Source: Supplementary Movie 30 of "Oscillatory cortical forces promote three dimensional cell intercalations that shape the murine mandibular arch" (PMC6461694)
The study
The authors image live, intact mouse embryos at about the 19 to 21 somite stage to ask how the mandibular arch, a core of mesenchyme covered by a single-layered epithelium, gets its shape, and test the roles of several genes.

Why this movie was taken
It shows an embryo with reduced Yap/Taz, which encode transcriptional effectors of the Hippo pathway. The matching figure uses T:Cre;Yap f/+;Taz f/f, with Cre acting in early mesoderm; the movie's full legend was not available, so the exact genotype is inferred. Green is most likely H2B-GFP, marking nuclei. It appears to be a 3D light sheet rendering in a single panel, with a ruled bounding box and a small coloured axis marker. Light sheet movies here were usually taken every 10 min for 2 to 4 h; the interval, scale and orientation of this one are not confirmed. The view may be turned during playback, so apparent motion may not all be cell movement.

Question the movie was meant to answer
How do cells in the arch move relative to their neighbours, and in what directions, when Yap/Taz is reduced?

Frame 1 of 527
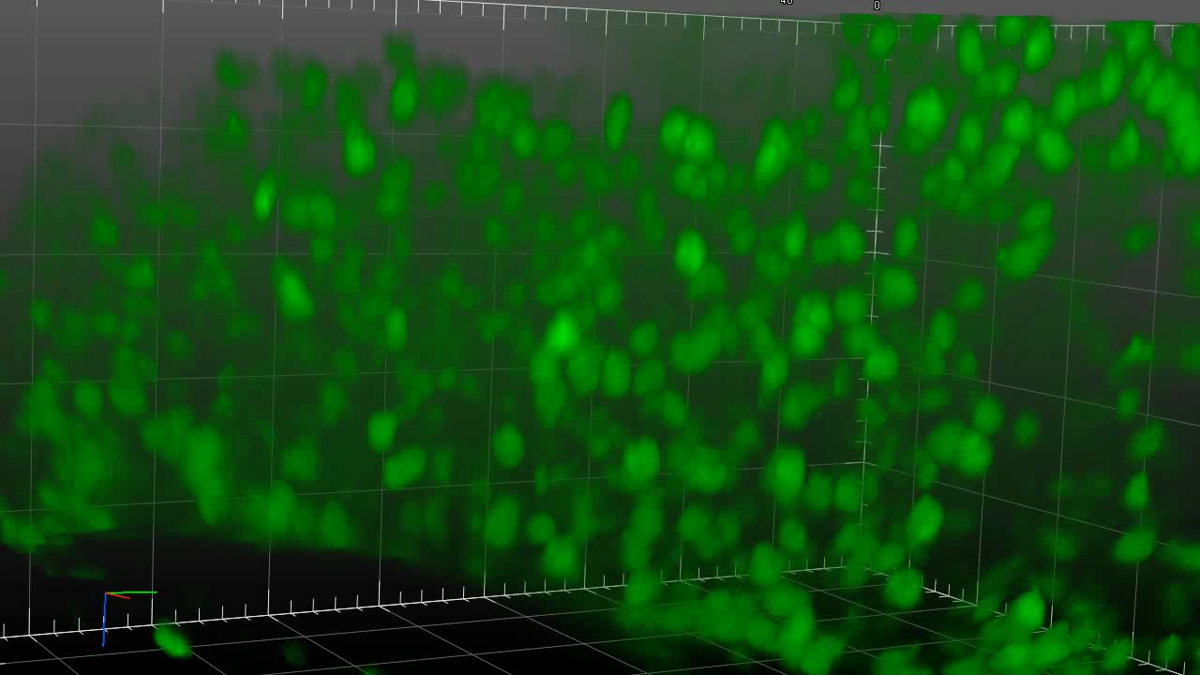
The mandibular arch is a bud of loosely packed mesenchyme, derived from cranial neural crest and mesoderm, wrapped in a single-layered epithelium. Its shape depends on where cells divide and on how they exchange neighbours: if cells intercalate along a preferred axis, the tissue can narrow and lengthen without much growth. In other systems, Yap and Taz enter the nucleus when cells are spread or under tension and, with TEAD factors, switch on genes for proliferation, the cytoskeleton and adhesion. Reducing them therefore tests whether mechanical signalling is needed for ordered cell movement. If T:Cre was used, the loss would fall mainly in mesoderm descendants, leaving crest and epithelium largely unrecombined.

Here, the tissue is a populated, three-dimensional mesenchyme: many separate oval nuclei, presumably marked by H2B-GFP, sit at different depths with unlabelled space between them, as expected for cells linked through matrix and slender processes. Many nuclei are elongated, but their long axes share no obvious direction. The brightest may hold more reporter or compacted chromatin, though I see no clear mitotic figure. Denser groups near the tissue edges could include epithelium, but membranes are unlabelled. One frame cannot reveal movement; neighbour changes must be separated from any turning of the view.

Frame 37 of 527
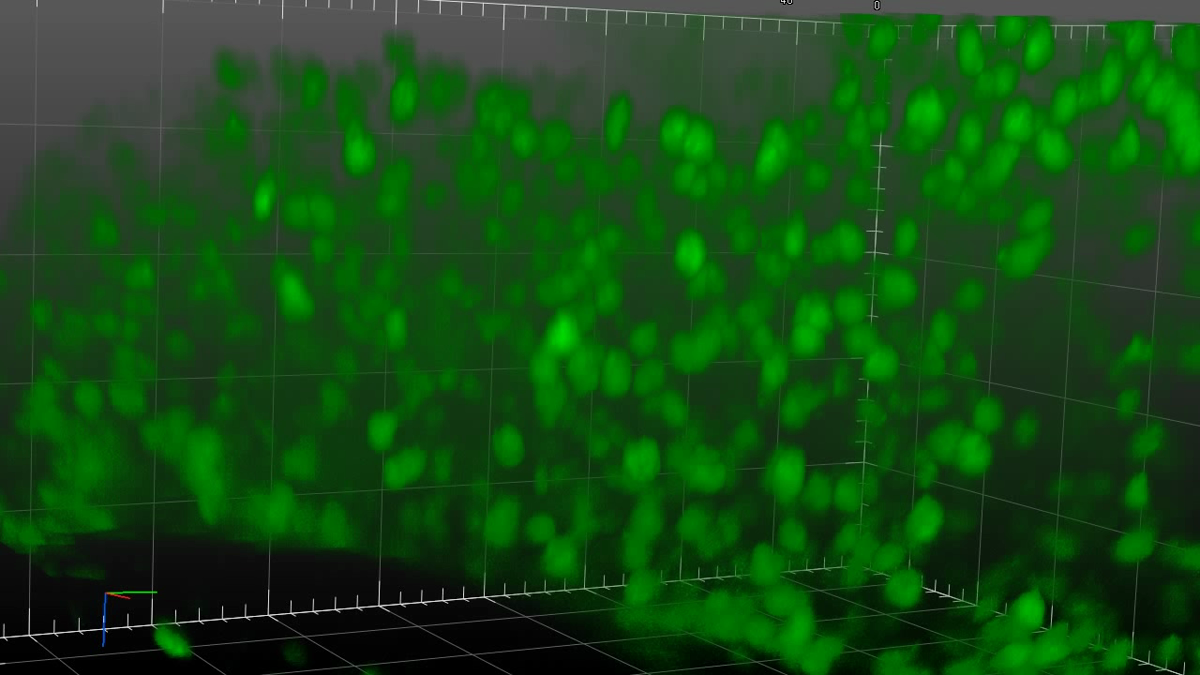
The mesenchyme shows no visible rearrangement over this interval: the nuclei keep the same neighbours, shapes, tilts and brightness, including the paired nuclei near the upper tissue edge and the elongated bright ones deeper in the arch. No nucleus divides, condenses or fragments. The bounding box is also still, so no turning of the view is hiding cell movement.

This stillness should not be read as an effect of reduced Yap/Taz. Living mesenchymal nuclei usually jostle at least slightly between time points taken minutes apart, so such exact repetition more probably means that one recorded volume is being held on screen. A 2 to 4 h recording every 10 min would hold only about 12 to 25 volumes, far fewer than 527 frames. Whether these cells still intercalate, and in which direction, remains untested until the next volume appears.

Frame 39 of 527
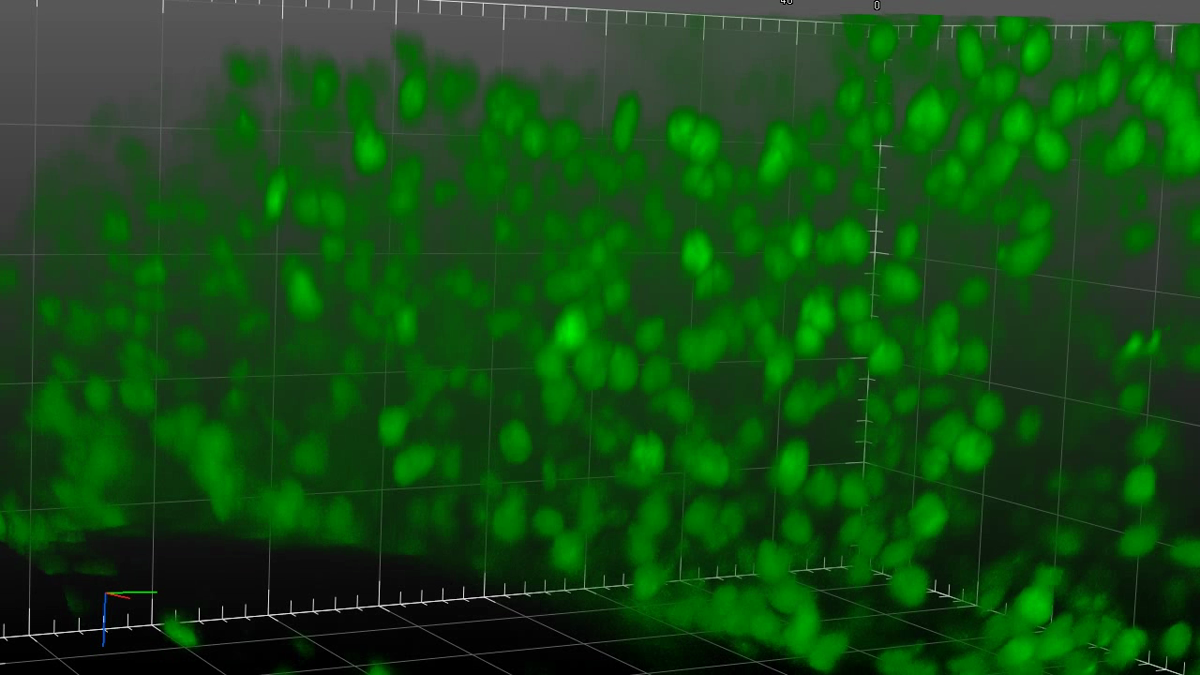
The mesenchyme now shifts as a connected sheet, with little visible neighbour exchange. Nuclei far from the dense upper group move toward it, those near it barely move, and many lower nuclei also rise slightly. Bright landmark nuclei keep their neighbours, while a few change outline or tilt. The whole change comes in one step and then holds, which supports the earlier idea that each recorded volume stays on screen for many frames.

The bounding box is still, so the view has not turned. The embryo itself may have drifted or tilted, which in perspective could produce this graded shift; tissue deformation is also possible. One step does not show directed intercalation.

In the sparse region just below the dense group, a small bright nucleus is replaced by two short, parallel bright bars, probably sister chromatids separating in anaphase. If so, at least one cell can still divide in this embryo, though the marker does not reveal whether that cell lost Yap/Taz.

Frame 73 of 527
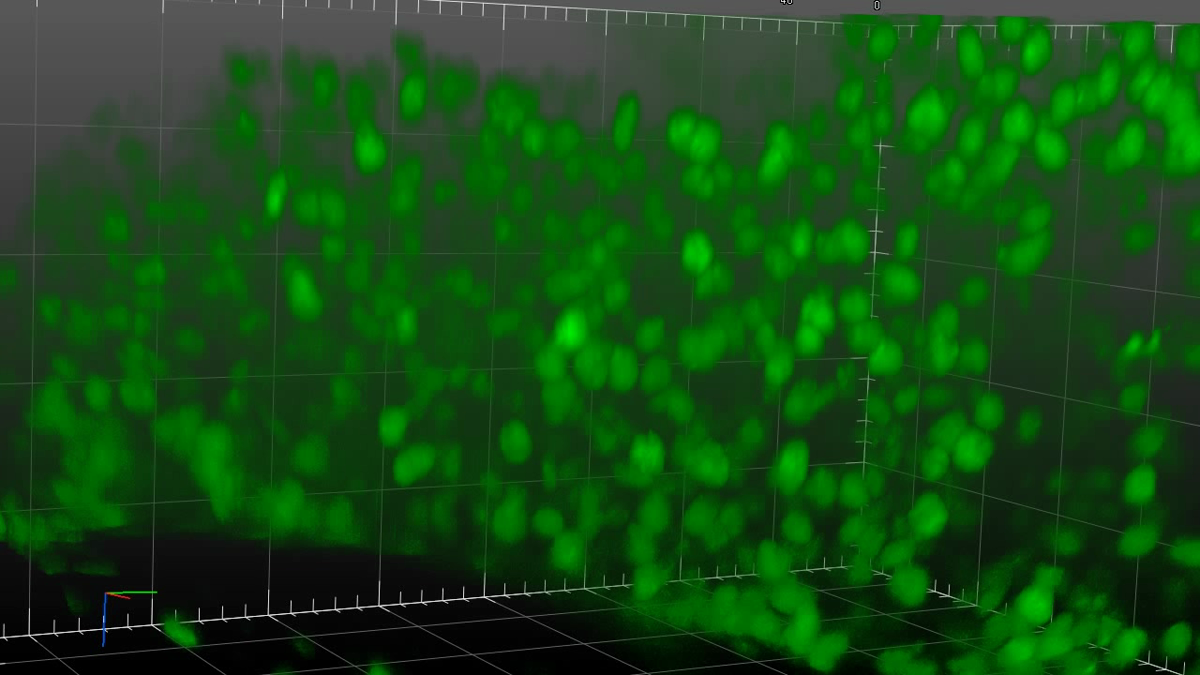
The mesenchyme shows no further movement: every nucleus I can follow keeps its position, tilt and neighbours, including the blurred clusters at the lower tissue edge. The probable anaphase pair is the most informative, because its two chromatin bars keep the same spacing and compaction. In living mammalian cells, anaphase chromosomes usually separate within a few minutes and then decondense, so a pair this unchanged most likely means a single recorded volume is still being shown, not a division stalled by reduced Yap/Taz.

Both holds so far last roughly 35 frames or more, and only two recorded volumes have appeared. At the usual but unconfirmed 10 min interval, everything seen so far would span about 10 min. There has been one real step of tissue movement, too little to judge whether these cells intercalate along a preferred axis. The next volume should show whether the bars become two daughter nuclei.

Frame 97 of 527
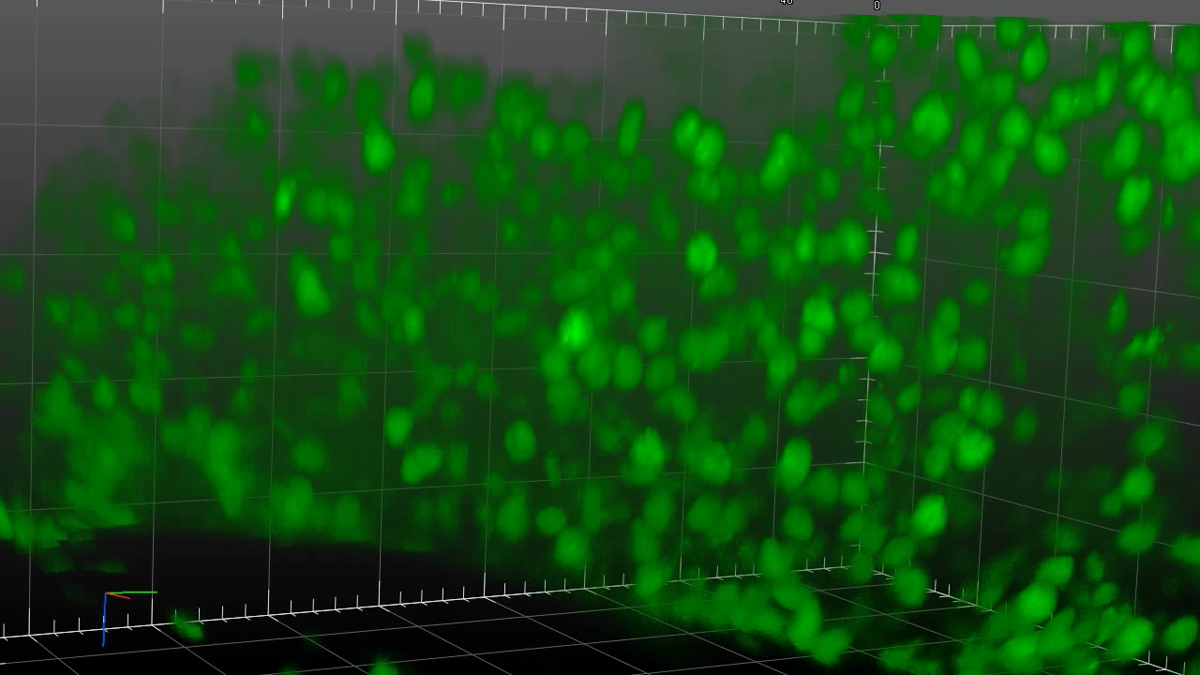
The mesenchyme takes a second single step and then holds still, again moving mostly as a connected sheet. Nuclei far from the dense upper group shift toward it, those midway shift about half as much, and those beside it hardly move or edge slightly the other way, while neighbouring landmarks stay together. This repeats the direction of the first step, so the movement is sustained. It could be tissue compaction along that axis or continued drift in depth, since the bounding box is still.

Below the dense group, a large bright nucleus and two slender ones appear abruptly, probably by entering the imaged volume, which favours some drift. Lower down, a nucleus now sits beside one that looked single: a local rearrangement or depth shift, not a demonstrated intercalation.

The presumed anaphase pair has become a tight cluster of several bright pieces instead of two rounded daughters. That weakens my earlier reading; fragmented chromatin in a dying cell, or a nucleus cut by the volume edge, is now at least as likely.

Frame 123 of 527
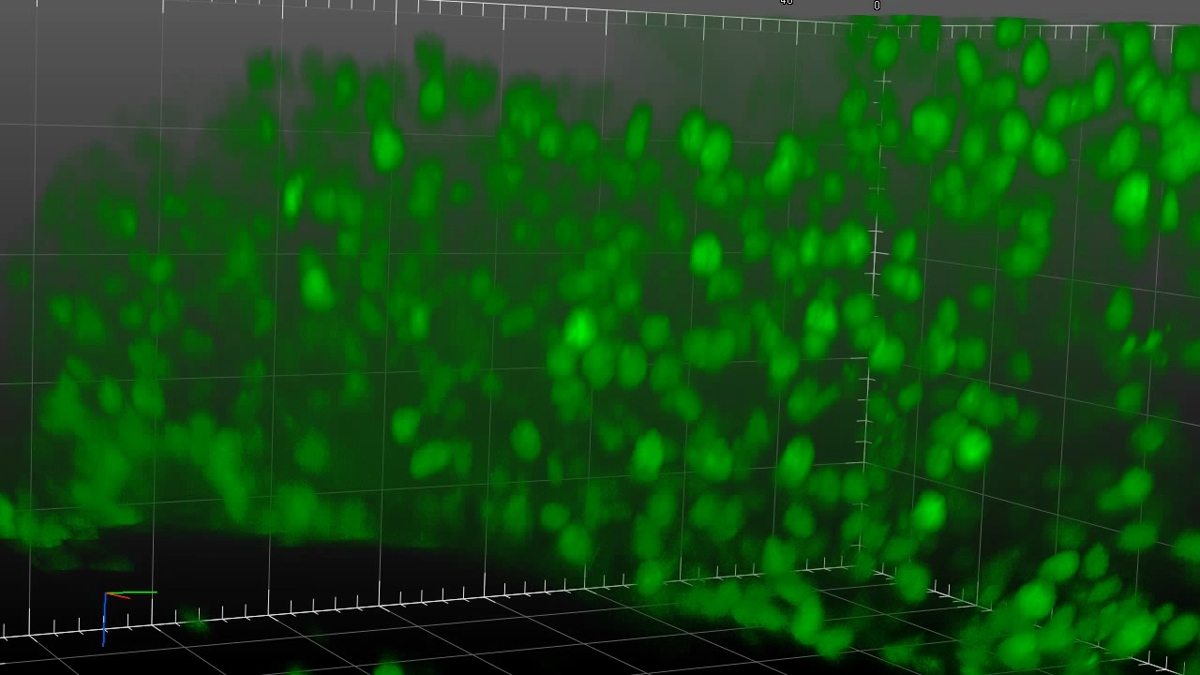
The mesenchyme takes a third step early in this interval and then stays still, with almost no neighbour exchange. Nuclei far from the dense upper group again shift most toward it, and those beside it barely or slightly backward. The far-edge cells moved about half as far as in the first step, so the movement is slowing there, as a settling sample would. Lower nuclei also rise a little while upper ones settle, so the shifts converge from several sides. Recession of the whole arch in depth would look like this in perspective; broad compaction remains possible. Directed intercalation should instead separate some neighbours, yet the brightest central nucleus keeps its cluster.

Below the dense group, the large bright nucleus and its slender neighbour become fuller, probably as more of each enters the imaged volume, supporting drift. The suspected anaphase chromatin remains as small separate pieces, further favouring death or truncation over normal division.

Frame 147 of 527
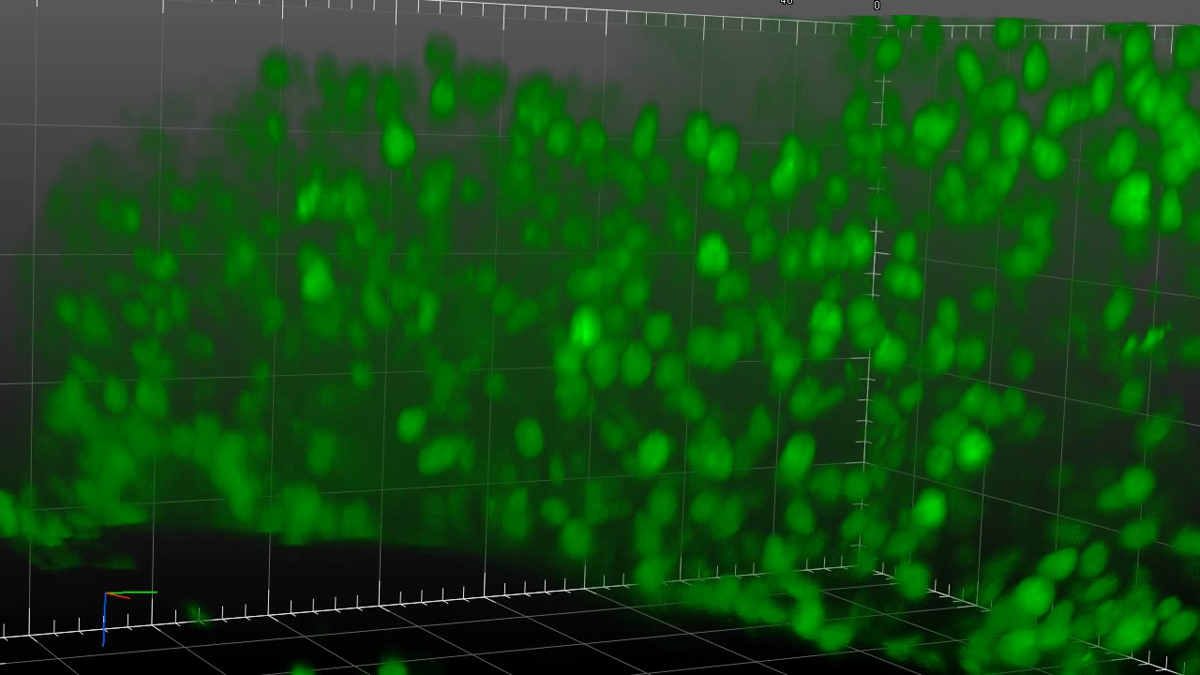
The mesenchyme takes a fourth single step in the same direction and then holds still, but this time the movement is less uniform. Nuclei along the upper margin shift most toward the dense group, while those in the farthest lower part shift only about half as far, a poor match for simple recession in depth. Tilting of the embryo or tissue deformation now seems more likely.

Two nuclei also depart from local flow. A bright slender one turns and closes most of the gap to its neighbours, while the larger bright one beneath it stays nearly level, rises slightly and becomes more upright. This is the clearest relative displacement so far, though overlap in depth could contribute and no completed neighbour exchange is visible.

The brightest central nucleus now shows two parallel dense bands, possibly chromatin condensing for mitosis. The suspected fragmented chromatin is still a row of separate pieces with no daughter nuclei, which further favours death or truncation.

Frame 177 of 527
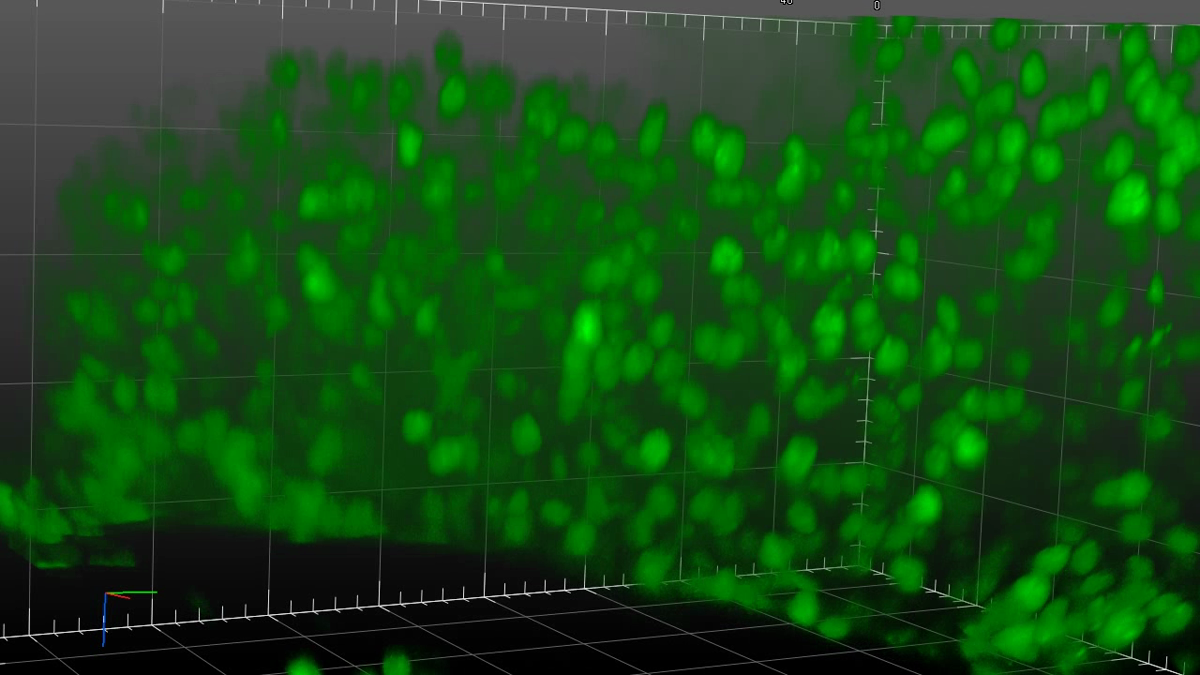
The mesenchyme takes two more small steps, one early and one late, and across both its upper cells slide past its lower ones. Upper nuclei keep moving toward the dense group, while the lowest barely move or go slightly the opposite way. This opposed motion, with the bounding box still, fits shear within the tissue or tilt of the whole embryo better than drift in depth alone; neighbours moving together cannot separate the two.

The central cluster shows a more local change. The brightest nucleus scarcely moves while the nuclei below it slip in its direction and line up as a slender column, opening a narrow gap from their rounder companions. Local squeezing or the start of intercalation could do this, but so could changing overlap in depth, and no neighbour exchange is complete.

The two dense bands in that brightest nucleus merge into one bright core without dividing, weakening my suggestion of mitotic condensation. The suspected chromatin fragments also persist without forming daughters.

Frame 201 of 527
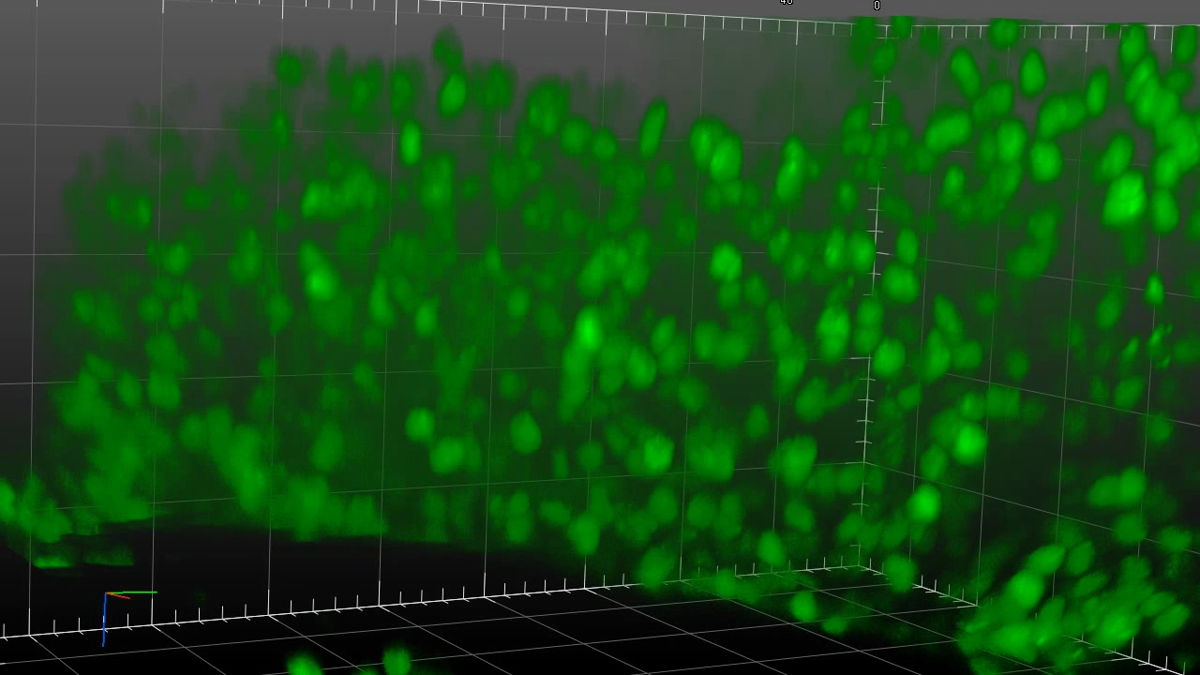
The mesenchyme holds still for most of this interval, then takes one small step at the end. Cells on the side far from the dense upper group edge toward it, central cells move little, and many beside it shift slightly back. This resembles the earlier converging steps more than the opposed upper and lower sliding of the last interval, so a steady shear through the arch looks less certain. Broad compaction or recession of the embryo in depth could both produce it.

Locally, two overlapping nuclei above and to one side of the central cluster become distinct, and the round nuclei beside the slender column change their spacing. Such small adjustments suit mesenchymal jostling or changing overlap in depth; no neighbour exchange is completed. The column stays beneath the brightest nucleus, which does not divide. A bright oval nucleus below the cluster becomes dimmer and less regular, probably by turning or changing depth, since no mitotic figure follows. The suspected chromatin fragments persist without forming daughters.

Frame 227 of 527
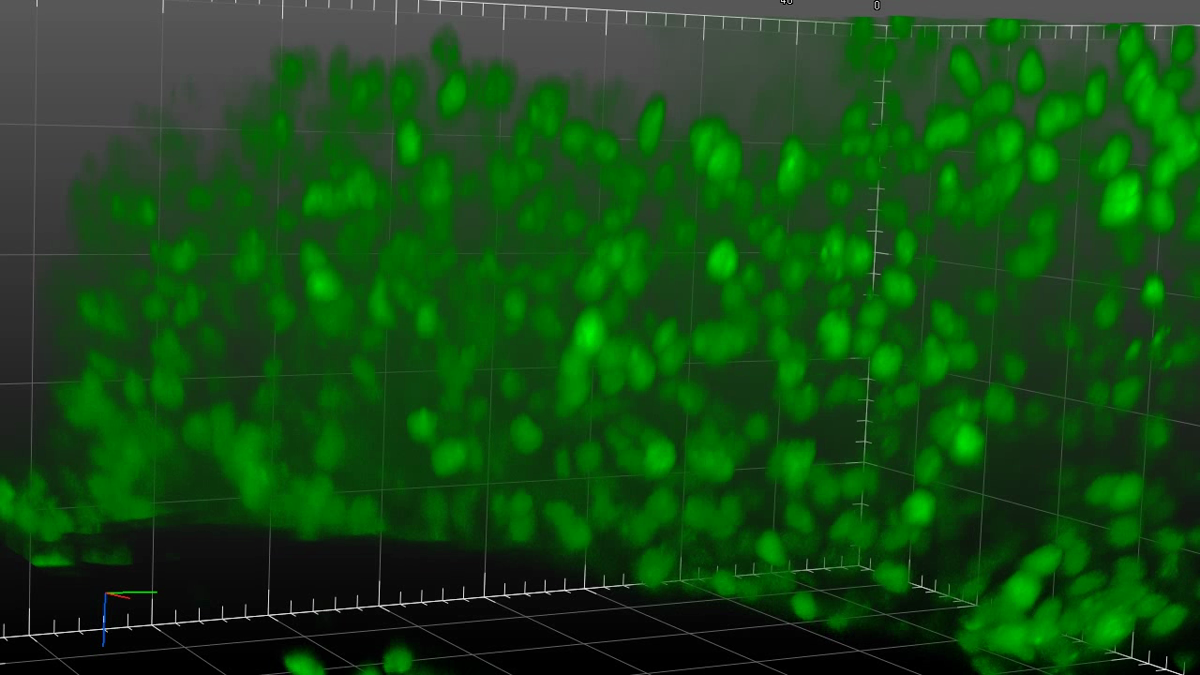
The mesenchyme holds still for most of this interval, then takes one small converging step late on, with cells mostly keeping their neighbours. Cells at the far side edge toward the dense upper group, while those beside and below that group shift back toward the centre; the central cluster and its slender column barely move. This repeats the previous step and adds no clear shear between upper and lower cells. Compaction or recession in depth both remain possible, and there is still no directed intercalation.

The most local change is just to one side of the dense group, where a smooth nucleus becomes speckled with several bright clumps. If H2B is the marker, its chromatin may be condensing for mitosis or breaking up as the cell dies; overlap with other nuclei could also contribute. Separated chromatin masses would support division, whereas lasting fragments would favour death. The older suspected fragments remain without daughter nuclei.

